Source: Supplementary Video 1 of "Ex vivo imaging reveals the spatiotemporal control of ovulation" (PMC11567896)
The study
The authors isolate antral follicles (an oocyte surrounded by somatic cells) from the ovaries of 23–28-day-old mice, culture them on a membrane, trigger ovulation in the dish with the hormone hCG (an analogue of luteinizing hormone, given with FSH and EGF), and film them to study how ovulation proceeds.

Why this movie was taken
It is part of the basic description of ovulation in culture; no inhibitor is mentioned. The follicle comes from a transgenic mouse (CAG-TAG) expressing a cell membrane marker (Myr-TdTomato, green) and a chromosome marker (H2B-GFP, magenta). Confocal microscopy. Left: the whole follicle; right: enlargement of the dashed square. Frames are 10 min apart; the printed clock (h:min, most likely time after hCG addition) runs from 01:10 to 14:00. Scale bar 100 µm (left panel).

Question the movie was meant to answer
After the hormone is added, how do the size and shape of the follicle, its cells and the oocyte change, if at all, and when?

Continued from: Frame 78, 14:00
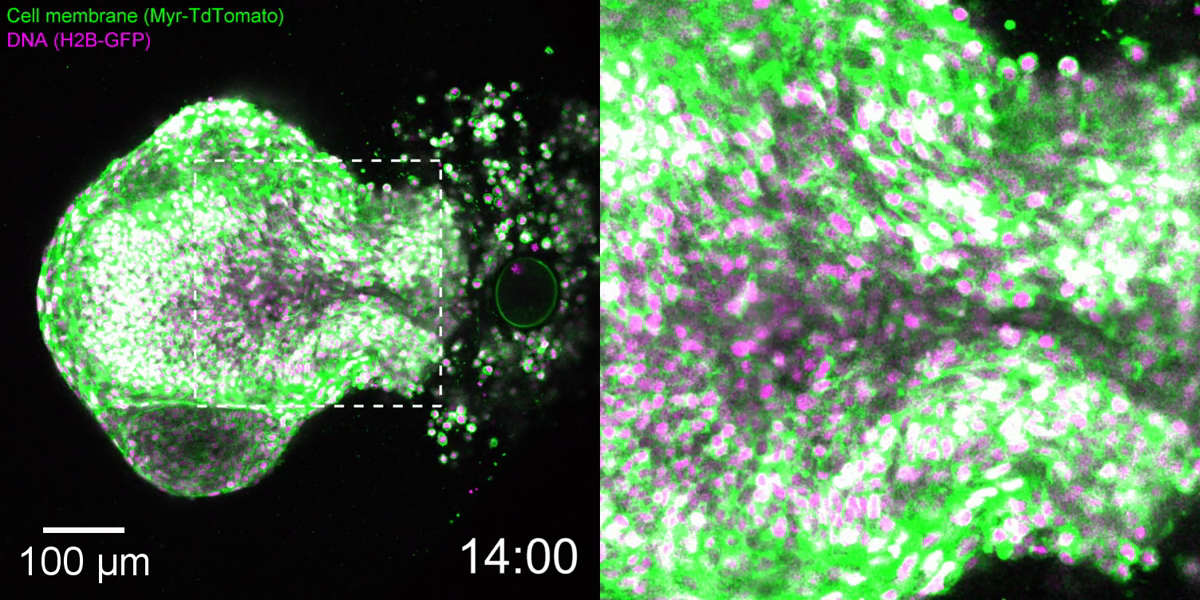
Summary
An antral follicle turns one hormonal signal into two linked outputs: a maturing oocyte and a wall that opens at one site. From other work, hCG acts on theca and mural granulosa, which relay it inward through EGF-like factors. Here the follicle widened from about 525 to 555 µm by 03:40, partly through a depth change, as fluid-like cavities formed around the oocyte. The oocyte's perinucleolar chromatin ring gave way to condensed chromosomes between 03:00 and 03:20, and these gathered by 06:10. Mural granulosa separated from the looser interior by 07:50, and cumulus dispersal became convincing by 09:30. From about 08:20 the follicle shrank and its wall thinned on one side, probably through theca contraction and proteolysis, neither labelled. Cells escaped from 10:40, and the oocyte left between 11:10 and 11:20, with chromosomes probably still at metaphase I. Granulosa then bulged through the breach, and by 14:00 the exit had narrowed to a slit. The smaller attached follicle stayed intact.

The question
The movie answers clearly for follicle size and shape: early swelling (mostly 01:10 to 02:50), a plateau to about 08:20, contraction by 09:30, a cone by 10:50, rupture and release by 11:20, then a necked, closing remnant (14:00). For the cells it answers partly: nuclei around the oocyte loosen modestly by 04:30, dispersal is visible at 09:30 and mural rearrangement at 11:40, but onset is gradual and signal varies with depth. The oocyte is about 70–75 µm across inside, becomes oval on exit (about 80 by 70 µm) and stays oval to 14:00. Its chromosomes condense by 03:20; later meiotic steps are unresolved, and from 07:20 to 10:10 they are out of view. One follicle in one optical plane, without an hCG-free control, cannot give volumes, typical timing or proof that hormone caused each change. The attached follicle's section also changes with depth, so small size changes are uncertain.

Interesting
First, the wall ruptured on a side where the early cavities were prominent, hours beforehand. Fluid asymmetry might mark the future exit, but in a dextran-filled follicle of the same study the fluid pool lay away from the exit early and shifted towards it only during contraction. Confidence is therefore low; map cavities in 3D across many follicles, or relocate them by microinjection.

Second, the oocyte left without visible anaphase or a recognisable polar body, and neither was clear by 14:00, although mouse oocytes in vivo usually ovulate at metaphase II. Release may not require completing meiosis I. The delay need not be abnormal: envelope breakdown was near 3 h, and only about 60% of cultured oocytes extrude a polar body by 12 h after it [PMC4418673]. Confidence is moderate, since anaphase could have been missed while out of focus, and a bright body about 16 µm outside the oocyte is probably a dying cell but not proven so; collect released oocytes, stain spindles and compare unimaged follicles.

Third, mural granulosa everted as lips, then the neck narrowed while theca nuclei moved inward. Local contraction may both limit granulosa loss and begin closure. Confidence is high for the shape change, low for mechanism; laser-cut the neck or block contraction after release, and follow luteal markers.

